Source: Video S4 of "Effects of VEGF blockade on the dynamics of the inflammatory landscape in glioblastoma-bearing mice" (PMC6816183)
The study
The authors graft DsRed-expressing GL261 glioma cells into the cortex of triple-reporter mice (Thy1-CFP//LysM-EGFP//CD11c-EYFP) and image the tumour through a cranial window in living, anaesthetised animals, with or without the anti-VEGF antibody bevacizumab, to study the innate immune response.

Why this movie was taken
It is one of the time-lapse two-photon recordings made to observe the behaviour of immune cells in the tumour environment. The text cites it for bevacizumab-treated mice. Red: DsRed tumour cells. Green: LysM-EGFP, in peripheral myelomonocytic cells (neutrophils, infiltrating monocytes and their progeny). Yellow: CD11c-EYFP, in a subset of microglia and in dendritic cells. Magenta: blood vessels, labelled with injected quantum dots. Single panel, 150 by 150 pixels, 200 frames. Time-lapses were taken on day 21 or 28 after grafting, either every 5 min for 3 h or at 0.2 Hz for 20 min; which applies here is not stated. No clock or scale bar is visible.

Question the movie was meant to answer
How do LysM-EGFP cells behave over time relative to the cells around them in the tumour?

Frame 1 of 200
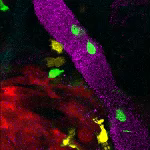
Innate immune cells are being filmed at the edge of a GL261 glioma, where a wide vessel passes the DsRed-labelled tumour mass. LysM-EGFP neutrophils and monocytes arrive in blood. In inflamed vessels generally, endothelial selectins slow such cells into rolling, integrins arrest them, and they crawl and cross the wall into tissue. The CD11c-EYFP cells are microglia or dendritic cells, which sample their surroundings and can present antigen. The recording asks how LysM-EGFP cells move relative to these neighbours, here under VEGF blockade: the same field lies within the paper's Video S2, a bevacizumab-treated mouse at day 28.

Several steps of that route seem to be occupied already. Three compact LysM-EGFP cells overlie the quantum-dot-filled lumen; each was scanned as a whole body, so they are probably rolling or adherent, whereas the thin streak near one of them is probably a cell carried past at blood speed. Another LysM-EGFP cell lies outside the vessel at the tumour margin, drawn out into a short protrusion that suggests it is motile, beside two abutting faint CD11c-EYFP bodies. Other CD11c-EYFP cells sit between vessel and tumour, some rounded and some with processes. The quantum dots stay largely within the lumen, so this stretch shows no gross leak. A single frame cannot establish movement, flow direction or extravasation.

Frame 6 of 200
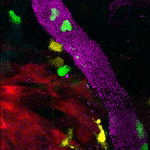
LysM-EGFP cells in the blood and in the tissue are now moving on two different timescales. In the lumen, one cell stays near the wall farther from the tumour for four frames, creeping less than a cell length per frame, then is no longer identifiable. This fits firm adhesion with intravascular crawling, followed by detachment or release into flow. Most other luminal cells are replaced between frames: a file along both walls is gone one frame later, when two others lie upstream or downstream. That corrects my first reading, since most are probably rolling or passing; one roller imaged at successive depths could also appear as several cells.

Outside the vessel, the LysM-EGFP cell at the margin shifts about a body length toward the vessel and rounds up, while another crawls in from beyond the tumour, reshaping as it goes, as amoeboid actin-driven migration would. CD11c-EYFP bodies stay put, consistent with resident surveillance. No cell is seen crossing the wall.

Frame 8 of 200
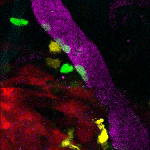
The LysM-EGFP cell at the tumour margin breaks a brief contact with its CD11c-EYFP neighbour. It starts apposed to the fainter rounded cell, extends blunt protrusions toward the vessel, then draws its body after them and stops just short of the wall. The neighbour is really two abutting faint bodies; the one closer to the crawler holds its place as the crawler leaves, so nothing yet suggests that it follows or retreats. The contact could be a short exchange or just crowding; no material is seen passing between them. The second crawling cell swings its long axis and stretches its front toward the vessel, as expected of repolarised actin-driven migration.

In the lumen, LysM-EGFP cells still turn over every frame: mid-stream bodies give way to a pale file along the tumour-side wall. This suggests margination or rolling, perhaps with one roller captured repeatedly, but not yet arrest. The margin cell was already outside, so its approach to the wall is not evidence of extravasation.

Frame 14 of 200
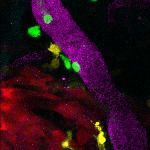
One LysM-EGFP cell in the lumen now persists instead of turning over every frame. From a pale mid-stream body it creeps less than a cell length per frame over six frames, brightening as it settles against the tumour-side wall. That fits integrin-mediated arrest and intravascular crawling, while others still flash past as thin scan-line streaks.

Just outside, the margin cell no longer stops short of the vessel. It presses against the wall, flattens, then stretches along it with a pointed front toward the brighter CD11c-EYFP cell, probably perivascular crawling. The two LysM-EGFP cells end up side by side, apparently on opposite faces of the wall, but neither crosses. Their pairing may be chance or a shared adhesive or chemokine-rich site.

The second crawling cell travels over a body length and nears the vessel, reorienting its body as it goes. The brighter CD11c-EYFP cell puts out short processes, one reaching its fainter neighbour, so it is actively probing rather than inert.

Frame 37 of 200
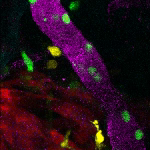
The second crawling LysM-EGFP cell makes a brief stop at a CD11c-EYFP neighbour and then turns back. It migrates to the brighter CD11c-EYFP cell by the vessel and touches it from about frame 21 to 23. By frame 25 it has separated, and it then branches, bends and finally stretches out with one end toward the tumour. This looks like amoeboid repolarisation, and such short contacts could be sampling or mere crowding. The CD11c-EYFP cell barely moves but loses its short processes and rounds up, probably pausing its probing.

The original margin cell slides along the outside of the wall, tucks in beside that CD11c-EYFP cell, shrinks to a faint remnant at frame 18 and is gone at 19. It probably crawled out of the focal plane, since neither engulfment nor crossing of the wall is visible.

In the lumen, the adherent cell spreads and reshapes without advancing through frame 25, then is gone at 26. After about a minute of hold, assuming 5 s per frame, its integrin bonds probably failed within one frame interval, so the arrest I inferred was temporary. Luminal traffic stays sparse to frame 33, then several cells reappear, suggesting delivery in bursts.

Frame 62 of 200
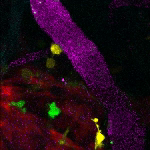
LysM-EGFP cells now enter the tumour. The second crawling cell follows the end it had pointed at the margin, crosses into DsRed-labelled tissue by about frame 45, then stretches sideways and branches, as expected of amoeboid migration through gaps between tumour cells. A second cell emerges at frames 43 to 44 as a faint elongated body against the vessel's tumour-side wall. It brightens over five frames and moves steadily inward. It may have just extravasated, but gradual brightening fits rising from another depth at least as well, since no crossing is visible.

Each covers roughly four rounded-cell diameters. If frames are 5 s apart, which 200 frames suggest, that takes about two minutes or less, a neutrophil-like pace. Their similar headings could reflect a shared chemoattractant or tissue tracks.

CD11c-EYFP bodies barely move; the bright perivascular one briefly extends toward the wall, then rounds up. In the lumen, one LysM-EGFP cell holds the tumour-side wall far upstream from about frame 36 to 51, creeping about a tenth of its length per frame while others pass it, then speeds up mid-stream and is gone by 54. That looks like firm adhesion with crawling, ended by detachment. The remaining traffic comes in surges, as at frames 46 and 58, and the vessel is empty at 62.

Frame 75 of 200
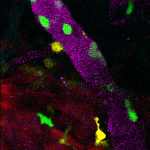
The LysM-EGFP cell left in view inside the tumour switches from steady travel to local probing. It throws out a lobe toward the vessel that hangs on by a thin neck at frame 66, retracts it, forms competing fronts, and by frame 73 has repolarised into one elongated body. Net progress is only about a body length, as when amoeboid cells test confined gaps. The leading cell fades and is lost by frame 71, probably out of focus. Their shared heading now looks weaker evidence for a sustained gradient.

At the tumour margin a faint CD11c-EYFP cell is on the move as well. It lengthens by about a cell diameter toward its rounded neighbour, with a small DsRed-bright speck at its edge, so not every CD11c-EYFP cell is a fixed resident.

Luminal LysM-EGFP traffic surges again, with longer contacts. One cell creeps along the tumour-side wall, then advances faster, consistent with intermittent adhesion. A paler one holds at the opposite wall from frame 71 and spreads, suggesting arrest. Another lies elongated in a neighbouring small vessel from frame 72, perhaps squeezed by its walls. No cell visibly crosses.

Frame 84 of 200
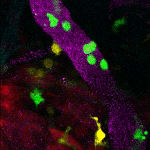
The LysM-EGFP cell inside the tumour turns from probing to sustained migration, and it is heading back out. It stretches along its axis by frame 77, shortens, swings its front toward the margin by frame 81 and then travels about one to two body lengths toward the faint CD11c-EYFP cells there, without touching them. Such a reversal suggests patrolling or local guidance rather than a fixed inward gradient.

In the lumen, one LysM-EGFP cell enters along the tumour-side wall and creeps on by less than a cell length per frame, becoming angular, which fits slow rolling giving way to crawling. Others crowd the opposite wall at frame 79, almost vanish at 83 and return clustered at 84. The paler cell I thought arrested there has left its site by frame 77, so its hold was brief.

The nearby CD11c-EYFP cell with a long process keeps its body still while the tip bends and extends, consistent with surveillance.

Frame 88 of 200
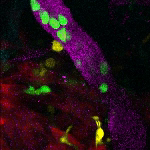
One LysM-EGFP cell in the vessel keeps a hold on the tumour-side wall while its neighbours wash away. The group at the opposite wall is gone by frame 85, yet this cell advances a third to a half of its length each frame, changing from angular to oval and back, as if adhesive bonds form and break under flow. If frames are 5 s apart and the cell is about 10 µm wide, that is roughly 0.8 µm/s. Patrolling monocytes crawl at about 9 to 36 µm/min, up to 0.6 µm/s (PMC5742122), whereas rolling in LPS-inflamed mesenteric venules runs at about 7 µm/s (PMC3919751). The irregular shape and pace therefore fit fast intravascular crawling better than rolling. By frame 88 it lies just across the wall from the bright perivascular CD11c-EYFP cell, but neither breaches the wall. A new burst brings four cells in close behind it, possibly captured at the same adhesive stretch.

In the tumour, the LysM-EGFP cell's outward run slows. It spreads sideways, splits into two lobes joined by a thin bridge by frame 87, then lies stretched parallel to the margin. This suggests competing actin-driven fronts or a squeeze through a gap, still short of the faint CD11c-EYFP cells.

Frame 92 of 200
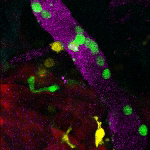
The LysM-EGFP cell in the tumour is being pulled between two fronts about a right angle apart. The lobe nearer the faint CD11c-EYFP cells extends toward them, stopping just short. The brighter end, probably holding most of the cell body, advances along the margin, and the bridge between them thins as the cell elongates. This supports competing actin-driven fronts, with any guidance toward the CD11c-EYFP cells still unresolved.

The lower of those CD11c-EYFP cells carries the DsRed-bright speck it has had since the mid-fifties. Cell and speck have moved together by about a cell diameter, so the speck is probably tumour material inside the cell or stuck to it. Red inclusions are common in CD11c-EYFP cells of this glioma model and rare in LysM-EGFP cells (PMC4872227). The act of uptake is not seen.

In the lumen, the held LysM-EGFP cell slows at frame 89, with a narrow tag at the wall beside the perivascular CD11c-EYFP cell, then moves on at about half a length per frame. The tag may be an adhesive tether releasing from a crawling cell. Another LysM-EGFP cell abuts it by frame 91, by collision or secondary capture. Files along first one wall, then the other last a single frame, so they are rolling or passing cells. No cell crosses the wall.

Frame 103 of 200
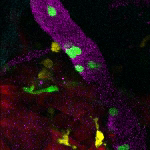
The LysM-EGFP cell in the tumour resolves its two-front contest by giving up the front nearest the faint CD11c-EYFP cells. That lobe thins and shortens through frame 99, and its contents gather at the bend by frame 101. The bend then pushes outward along the margin, leaving a straighter cell with two thick ends. The opposite end hardly advances, so this is repolarisation, probably by actomyosin retraction of the losing lobe, with little net travel. It weakens the case for steady attraction to those CD11c-EYFP cells. The DsRed speck stays within the lower of them as it shifts slightly toward the vessel, so the cell still seems to be carrying tumour material, ingested or attached.

In the lumen, the held LysM-EGFP cell is gone from the tumour-side wall by frame 94, and a file along the opposite wall at 97 is transient. Another cell reaches the tumour-side wall beside the perivascular CD11c-EYFP cell at 99. If it is the one seen at 101 and 103, it slows there, joined by neighbours. Repeated capture suggests a locally adhesive endothelial patch, though flow geometry could contribute; no cell crosses.

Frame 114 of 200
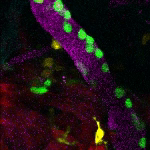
The LysM-EGFP cell in the tumour abandons its front along the margin and builds a new one toward the faint CD11c-EYFP cells. Its far end draws in first, making a dumbbell by frame 107 that merges into one body. The vessel-facing end then retracts while a side protrusion appears at frame 110 and swells into a thin-necked lobe by 114, almost reaching the lower CD11c-EYFP cell, which still holds its DsRed speck. Actin-driven fronts probably keep competing here, so the cell probes locally with little net travel, without settled attraction or confirmed contact.

In the lumen, a cell that has been in view since about frame 95 creeps along mid-stream at about an eighth of its length per frame until 113. At roughly 15 µm/min for a 10 µm cell and 5 s frames, that is a crawling pace (PMC5742122), probably on the vessel's roof or floor. Another nears the wall away from the tumour, slowing until frame 110, then is gone. Holding at these sites weakens my idea of one local adhesive patch. The long file on that wall at frame 114 may be few rollers imaged repeatedly, so burst size is uncertain. No cell crosses.

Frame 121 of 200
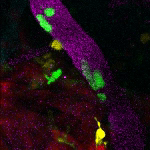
The LysM-EGFP cell in the tumour ends its local probing with a clear repolarisation toward the vessel. It first branches into several thin arms by frame 116, probably competing actin-driven fronts reaching into gaps between cells. Its contents then gather into the vessel-side arm through frame 119, and by 121 it has a broad leading end and a thin, forked rear, as expected when actomyosin contraction empties the losing arms. It gains about a body length and leaves the densest DsRed-labelled tissue.

On the way it abuts the lower, speck-bearing CD11c-EYFP cell from about frame 115. That cell draws up beside its rounded neighbour, and the pair sends extensions toward the small side vessel. The crawler may have pushed it aside or prompted it to move, but the two could also be leaving independently. The crawler does not stop there, which weakens the case for attraction.

In the lumen, the long file vanishes by frame 116, so those cells were passing or rolling. The earlier mid-stream creeper has gone too, but a new round cell appears upstream at 116 and creeps slowly in mid-stream, again at a crawling pace and probably on the vessel's roof or floor. A fresh burst fills the tumour-side wall at 121; no cell crosses.

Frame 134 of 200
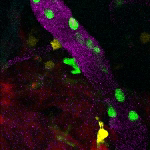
Two cells leave the tumour edge in different directions. The LysM-EGFP cell draws in its forked rear by frame 123, shortens and broadens over one to two body lengths, and reaches the outside of the vessel by 130. It spreads along the wall, and by 134 has two bent ends: one along the vessel, one back into tissue. Competing actin fronts probably now probe the perivascular surface. A paler round body overlies it in the lumen at 131 and 132 and is gone by 133, probably a passing luminal cell, so re-entry into blood is not shown.

The speck-bearing CD11c-EYFP cell separates from its rounded neighbour, spreads against the small side vessel, and fades there from 131 to 133 as a CD11c-EYFP body grows on the vessel's far side. It has probably squeezed over or under that vessel, leaving a small trailing remnant with the DsRed speck behind, though a second cell rising into focus would look similar. Such migration fits a dendritic cell better than a resting microglial cell. The rounded neighbour stays. The perivascular CD11c-EYFP cell regrows short processes from 132.

In the lumen, the slow LysM-EGFP cell advances about a fifth of its length per frame, some 25 µm/min for a 10 µm cell, and puts out a small protrusion at 124 to 130 as it nears the opposite wall. That fits intravascular crawling (PMC5742122). Other traffic surges at 134.

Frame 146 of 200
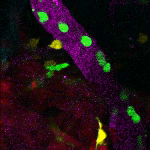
The LysM-EGFP cell leaves the vessel wall and crawls back to a CD11c-EYFP neighbour, so its stay on the perivascular surface was short. It is forked against the wall at frame 136, gathers into one compact body just off it by 140, then turns a new front on the rounded faint CD11c-EYFP cell that stayed behind. The two touch or overlap by 143. At 146 the crawler is stretched thin, with a split front against that cell and a tapered end toward the vessel. The CD11c-EYFP cell now looks flattened, perhaps by being pushed or overlain. The approach reopens some attraction, but random patrolling would also bring them together, and no exchange or uptake is visible. The CD11c-EYFP cell beyond the small side vessel holds there and extends a short process.

In the lumen, one LysM-EGFP cell seems to hold the tumour-side wall throughout, creeping until about frame 142 and then moving faster, as if adhesive bonds were loosening. The earlier slow crawler can no longer be followed once a file passes along the opposite wall at 136. The perivascular CD11c-EYFP cell extends a pointed process away from the vessel.

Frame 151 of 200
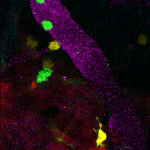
The LysM-EGFP crawler ends its encounter with the faint CD11c-EYFP cell by repolarising toward the tumour. Its tapered vessel-facing end is drawn in between frames 147 and 149 as a lobe on the tumour side swells, and the contents merge into one compact body by 151, probably by actomyosin retraction of the losing front. It shifts about half a body length, its rear still touching the CD11c-EYFP cell and its new front beside a DsRed-bright body; uptake is not shown. The CD11c-EYFP cell rounds up again, so its flattening was probably passive deformation or overlap. Contact lasting several frames is longer than earlier touches, but not evidence of signalling.

In the lumen, cells differ in grip. One on the tumour-side wall creeps at roughly a sixth of its length per frame, while its mid-stream neighbour appears to accelerate from frame 148, fades and is gone by 151, consistent with failing adhesive bonds. The downstream lumen empties, and no cell crosses.

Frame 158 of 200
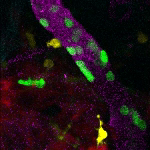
The LysM-EGFP crawler leaves its CD11c-EYFP neighbour and re-enters the tumour edge. It breaks contact by frame 153, moves over the DsRed-bright body ahead, then turns its front parallel to the margin. By 158 it is stretched into a thin rod with a thicker rear, as expected of an actin-led front pulling through a narrow path. The DsRed body stays where it was while the crawler slides across it, which favours migration over or around tumour material rather than uptake. The CD11c-EYFP cell remains rounded in place and does not follow.

In the lumen, the creeping cell on the tumour-side wall is gone from its site by frame 152, probably released into faster rolling or flow. Traffic nearly empties, then a burst lines the opposite wall at 156 and 157 and occupies both walls by 158. The long body on the tumour-side wall could be a deformed cell, abutting cells or one roller imaged repeatedly. A LysM-EGFP body beyond the vessel at 153 is probably passing through a capillary. No cell crosses the wall.

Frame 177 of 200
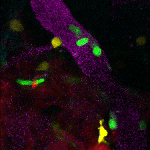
The LysM-EGFP crawler stalls in the tumour, draped across the DsRed-bright body it had been sliding over. It stays there from frame 158 to 177, its ends swelling and thinning in turn until it forms a slim crescent. It is probably held between two opposing fronts, either at an obstacle or probing it. The DsRed signal crosses or overlaps its middle without clear enclosure, so uptake remains unproven. The neighbouring CD11c-EYFP cell shifts slightly and points a short process toward it.

While the crawler stalls, the CD11c-EYFP cell beyond the small side vessel runs. It stretches into a rod with its rear still at that vessel, travels about two cell diameters away from the tumour by frame 169, roughly 20 µm/min if frames are 5 s apart, then retracts its tail and rounds up. A DsRed-bright point lies in the tail at 166 to 171, possibly the speck left at the vessel earlier, although a faint DsRed strand runs alongside. Resident microglial bodies hardly move on this timescale, and CD11c-EYFP bodies in this model become more mobile by day 28 as dendritic cells accumulate (PMC4872227), so this is probably a dendritic cell. The perivascular cell withdraws its processes.

In the lumen, one LysM-EGFP cell holds the wall away from the tumour through frame 167 while traffic clears, suggesting firm but temporary adhesion. A burst follows at 171; no cell visibly crosses.

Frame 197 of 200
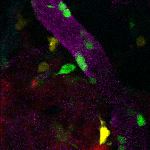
The LysM-EGFP crawler breaks its stall by letting the vessel-facing front win. Both ends first extend away from the DsRed-bright body, stretching the cell into a long, wavy rod by frames 184 to 187. The tumour-side end then withdraws, the contents gather into a forked body by 194, and by 197 the cell is a teardrop with a broad front near the vessel wall and a thin tail. Slow stretching followed by about two body lengths of quick travel fits a front-to-front contest ended by rear actomyosin contraction. The DsRed body stays behind, so the long overlap was not lasting uptake; the crawler probably probed or squeezed past it.

In the lumen, LysM-EGFP cells crowd in at frame 187, then turn over, supporting burst delivery with brief adhesion. One lies elongated inside the tumour-side wall opposite the crawler at 197; neither crosses. The perivascular CD11c-EYFP cell becomes irregular then, but a response to the returning crawler is unproven.

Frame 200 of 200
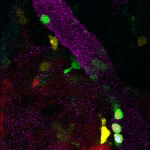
The LysM-EGFP crawler completes its return to the outside of the vessel. Its broad front reaches the wall by frame 199 and starts to spread along it, while a thin, knobbed tail still trails toward the tumour, as expected when the front advances before the rear detaches. At 200 its body dims against the wall, probably by flattening or curving out of focus. A luminal cell abuts it across the wall at 199 but is gone a frame later, so neither extravasation nor return to blood is shown.

In the lumen, a burst crowds this stretch at 199 and almost clears by 200, again favouring rolling or passage over arrest. Three downstream cells then show signal across channels, more likely spillover from very bright cells than CD11c expression.

Overall, the crawler shuttles between tumour, CD11c-EYFP cells and perivascular surface, making brief contacts. Most CD11c-EYFP cells hold position while extending processes, but at least one migrated out of the tumour edge, apparently carrying DsRed-labelled material. One recording cannot attribute any of this to bevacizumab.

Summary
LysM-EGFP myeloid cells reach this glioma margin in blood, some grip the vessel wall, and others migrate through tissue among mostly resident CD11c-EYFP cells. The field lies within the paper's Video S2, a bevacizumab-treated mouse at day 28. If frames are 5 s apart, as 200 frames suggest, the movie lasts about 17 min. In the lumen, cells pass in bursts, but several creep for a minute or more (frames 9 to 25, 36 to 53, 81 to 93, 95 to 113, 116 to 136, 140 to 151) before letting go. Most advance a tenth to a fifth of their length per frame, a crawling rather than rolling pace.

Outside it, two cells enter the tumour by frame 62 (about 5 min). One is lost; the other, if followed correctly, probes with competing fronts at 92 to 114, returns to the vessel by 130, contacts a faint CD11c-EYFP cell at 143 to 152, re-enters the tumour edge by 158, stalls to 177, and is back at the wall by 199. These shape changes fit actin-driven fronts and actomyosin retraction, though neither was labelled. Most CD11c-EYFP bodies hold position while extending or withdrawing processes. At least one migrates, moving with a DsRed-bright speck from the tumour edge (56 to 132); probably the same cell then crosses a small vessel and runs about two cell diameters farther (157 to 169). No cell visibly crosses the wall of the large vessel.

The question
The movie answers this partly. LysM-EGFP cells are the most mobile population: in tissue they crawl, repolarise and reverse between tumour, perivascular surface and CD11c-EYFP cells (frames 62, 103, 146 and 200). Their contacts with CD11c-EYFP cells are brief, around frames 6 to 8, 21 to 23 and 115 to 121, with the longest at 143 to 152, under a minute. After it the crawler leaves and the CD11c-EYFP cell stays. By contrast, in the paper's Video S3, cropped from the untreated recording, a LysM-EGFP cell stays beside one CD11c-EYFP cell for most of the movie, and occasional lasting pairs are known in this model (PMC4872227). Lasting pairing, uptake by LysM-EGFP cells and extravasation are not shown here. The crawler neither homes steadily on tumour nor on CD11c-EYFP cells, so patrolling fits best, although chance encounters cannot be excluded. Few tissue cells and one optical plane prevent generalisation or any claim about bevacizumab.

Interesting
1. The crawler often holds two opposing fronts before one wins (frames 88 to 92, 103, 177 to 187). Confinement between tumour cells may set its direction as much as chemokines do. The shape changes are clear; the cause is a guess. Imaging an F-actin reporter in LysM-positive cells, with volumetric tracking and chemokine-receptor blockade, would separate these.

2. Luminal LysM-EGFP cells come in bursts separated by near-empty periods (frame 62 against 103 and 146), and slow crawlers persist through both. Uneven flow or upstream capture and release could cause the bursts. I am moderately sure of the pattern, but less of cell numbers, since a roller may be imaged repeatedly. Fast line scans with labelled red cells, and selectin or integrin blockade, would test it.

3. A CD11c-EYFP cell moves with a DsRed-bright speck for over 70 frames (56 to 132). Red inclusions are frequent in CD11c-EYFP cells of this model (PMC4872227), so this may be a dendritic cell carrying tumour material away. I am fairly sure that they move together, less sure that the speck is internal or that one cell crosses the small vessel. Fast depth stacks and dendritic-cell markers would decide.

